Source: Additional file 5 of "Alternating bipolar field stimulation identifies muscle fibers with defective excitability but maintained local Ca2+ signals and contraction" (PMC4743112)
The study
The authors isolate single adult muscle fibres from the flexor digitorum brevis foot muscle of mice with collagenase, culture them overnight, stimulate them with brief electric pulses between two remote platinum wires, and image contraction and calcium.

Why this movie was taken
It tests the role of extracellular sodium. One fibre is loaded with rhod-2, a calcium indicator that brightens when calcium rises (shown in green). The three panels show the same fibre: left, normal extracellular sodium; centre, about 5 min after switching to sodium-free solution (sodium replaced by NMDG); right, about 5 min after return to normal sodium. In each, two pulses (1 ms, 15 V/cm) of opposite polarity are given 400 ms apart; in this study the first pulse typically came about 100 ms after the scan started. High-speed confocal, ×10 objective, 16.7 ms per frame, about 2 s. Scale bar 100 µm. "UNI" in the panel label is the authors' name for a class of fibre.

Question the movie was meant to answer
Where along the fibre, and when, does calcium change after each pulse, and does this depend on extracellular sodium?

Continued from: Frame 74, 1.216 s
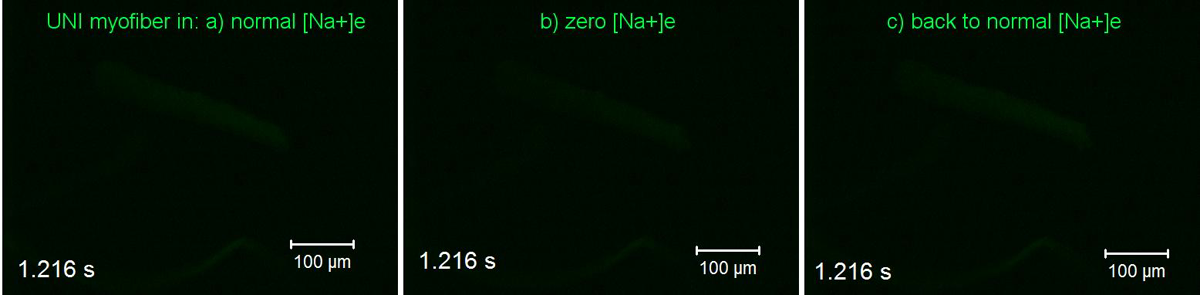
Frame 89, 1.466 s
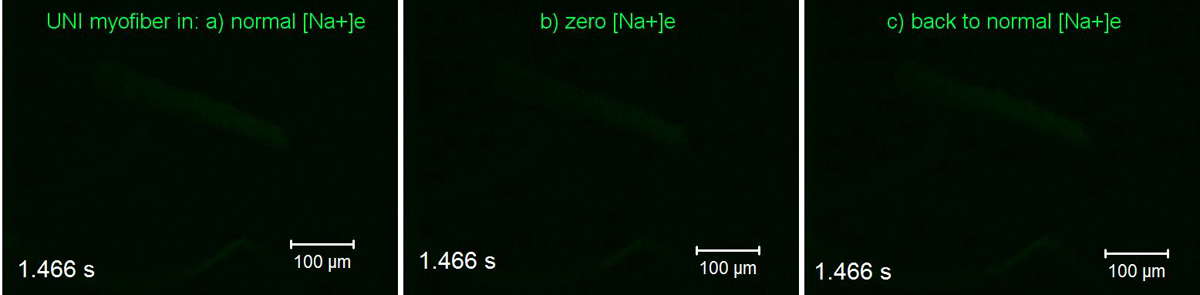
The fibre stays still in all three conditions, now almost 0.9 s after the second pulse, and in normal sodium it is still slowly disposing of calcium. Neither end moves, and no release starts anywhere along the fibre or in the neighbours. Between neighbouring frames rhod-2 only flickers, but averaged over this interval it sinks further in both normal-sodium recordings, from roughly 30% to roughly 25% above its starting level. The part of the sodium-free fibre that never responded stays flat over the same time. Closed ryanodine receptors and SERCA are thus probably bringing calcium down against a slow return from parvalbumin or mitochondria.

The brighter signal in normal sodium than without therefore shrinks, as a calcium residue from whole-fibre release should, leaving a smaller fixed difference that was there before the first pulse. The continued quiet in sodium-free solution also shows that the local responses followed the pulses and were not part of ongoing spontaneous release.

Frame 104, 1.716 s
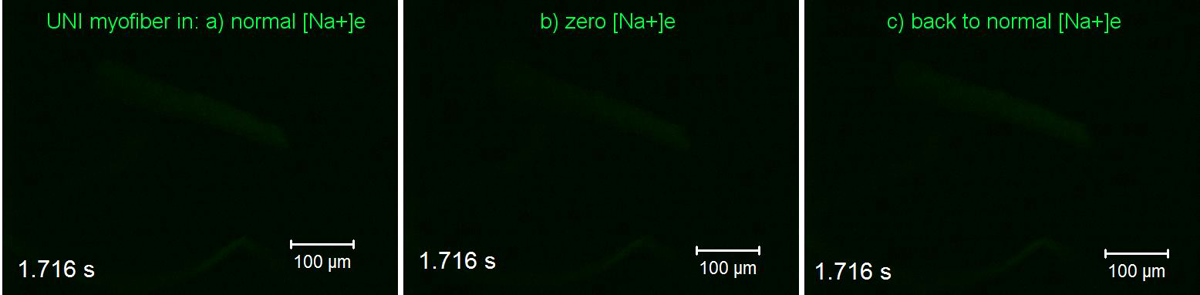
The fibre remains still in all three conditions, more than 1.1 s after the second pulse. In both normal-sodium recordings rhod-2 is a trace dimmer again. The step is smaller than the flicker between frames, but it continues a steady decline that the unresponsive middle of the sodium-free fibre does not share, so calcium clearance is probably still finishing. Neither end moves, and no release starts in this fibre or its neighbours. Ryanodine receptors are presumably closed while Cav1.1 sits at its resting voltage, with SERCA slightly outpacing what parvalbumin and any leak return.

This long quiet strengthens the link between pulse and release: each pulse produced one brief response, over the whole fibre with sodium and at one end, set by polarity, without it. The sodium-free fibre's stable, dim baseline also shows no delayed calcium overload. That is expected, since in modelled fast fibres sodium–calcium exchange has only about 1% of SERCA's capacity [PMC8624975]. Rhod-2 could still miss a small or slower rise.

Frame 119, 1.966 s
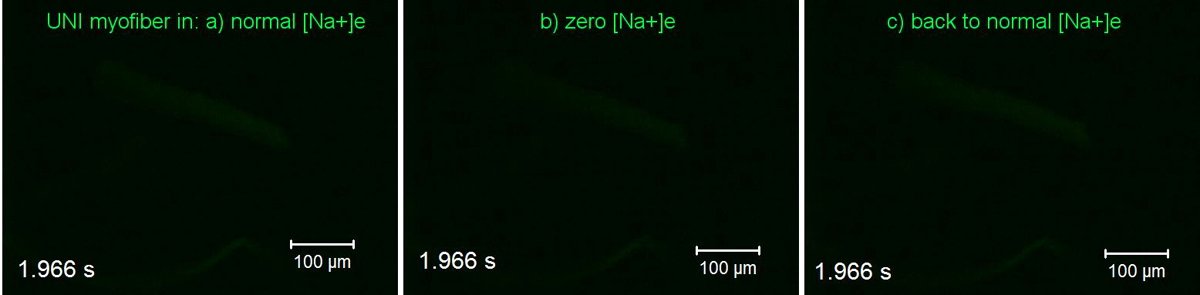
The fibre stays still in all three conditions to the end of the recording, almost 1.4 s after the second pulse. Neither end moves and no release starts. In normal sodium rhod-2 has continued to sink but remains about 20% above its starting level, less than 2% of the peak, so the last calcium is probably still being returned to the store.

The movie therefore answers its question for the main fibre. With sodium, each pulse released calcium along the whole fibre within one frame and caused a twitch. Without it, release stayed at one end, switched ends with polarity, and produced no visible shortening of this fibre. Full-length release and twitching returned with sodium, so the loss was reversible here. Sodium is thus needed to spread excitation, not for local release, which the field can probably trigger by moving Cav1.1 directly.

One limit remains: at 16.7 ms per frame, the travelling action potential is inferred, not seen. Sodium-channel block gives independent support. In a companion movie of the same study, tetrodotoxin likewise confined release to one end and let polarity choose which.

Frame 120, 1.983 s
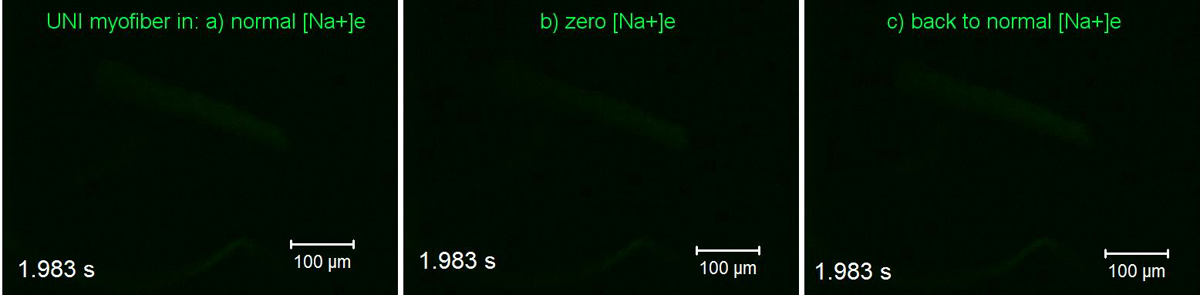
The fibre does not visibly change over this last 17 ms; it stays still in all three conditions. Rhod-2 varies only within frame-to-frame flicker, both ends hold their positions, and neither this fibre nor its neighbours release calcium. Ryanodine receptors are probably still closed, with SERCA balancing or slightly outpacing any calcium returned by leak and buffers.

This quiet adds no new evidence about sodium, but it leaves the earlier conclusion intact: the fibre released calcium only after the pulses, along its whole length with sodium and at one polarity-selected end without it. The result comes from one main fibre and two pulses per condition. Its neighbours agree that spread is lost without sodium, but two of them did not regain responses to both polarities after washout. Because NMDG replaced the sodium, the main fibre's recovery argues against lasting harm from NMDG to that fibre. The neighbours leave open slow washout, slow recovery of excitability, or damage.

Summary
In skeletal muscle, sodium channels normally carry an action potential over the sarcolemma and into the T-tubules. There Cav1.1 opens ryanodine receptors, and calcium released from the store triggers contraction. Here the fibre rested until the first pulse acted, by 0.200 s. In normal sodium, rhod-2 then brightened along its whole length within one frame. Shortening was just starting in that frame and reached about 20 µm, or 6–7% of its length, at 0.217–0.233 s. Relaxation was under way at 0.267 s, and length had recovered by about 0.33 s. A slow calcium tail outlasted the twitch, probably reflecting SERCA uptake while parvalbumin gave calcium back. The opposite pulse repeated this sequence at 0.600–0.716 s. Without sodium, the first pulse released calcium only at the narrow end and the second only at the broad end, and both signals faded in place without visible shortening of this fibre. The field itself probably depolarised the cathode-facing membrane. After sodium returned, this fibre regained full-length release and twitching. It then stayed still to 1.983 s, while rhod-2 in normal sodium sank slowly, ending about 20% above its starting level.

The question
For the main fibre the movie answers clearly. With sodium, calcium rises along the whole fibre within one frame of each pulse (0.200 and 0.600 s). Without it, calcium rises just as promptly but only within about 80–100 µm of one end, and reversing polarity swaps the end. Spread along the fibre therefore depends on extracellular sodium, whereas local release does not. Full-length signals after washout show that the loss was reversible in this fibre, though not fully in its neighbours. The mechanism is answered only partly: at 16.7 ms per frame the propagating action potential and its starting point are inferred, and neither membrane voltage nor electrode polarity is shown. A companion movie supports it, because tetrodotoxin also restricts release to one polarity-selected end.

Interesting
First, two neighbouring fibres did not recover when the main fibre did. Before the test, the upper-left and the long lower fibre answered both pulses equally. After sodium returned they answered only the first, with a signal that faded along their length, and the second left them at baseline in view. I am confident of this difference, but not of its cause: slow washout, slow recovery of sodium channels, or damage. Longer washout, with voltage-dye imaging, would test this.

Second, the "bent" lower neighbour is probably two fibres meeting at the bend. The long limb lights after the first pulse in every recording, whereas the short one lights only after the second, even in normal sodium. The short one may thus lack a propagated action potential from the start. My confidence is moderate to high that they are separate. A membrane stain or z-stack would settle it.

Third, local release can produce force although the main fibre did not visibly shorten. Without sodium, the long lower neighbour partly straightened after the first pulse, and fibre ends in the companion tetrodotoxin movie pull in by several micrometres. In the main fibre, attachment to the dish or stretching of inactive sarcomeres may have hidden a small contraction. I am confident of the neighbour's movement, but not of that explanation. Sarcomere-length imaging during graded pulses would test it.

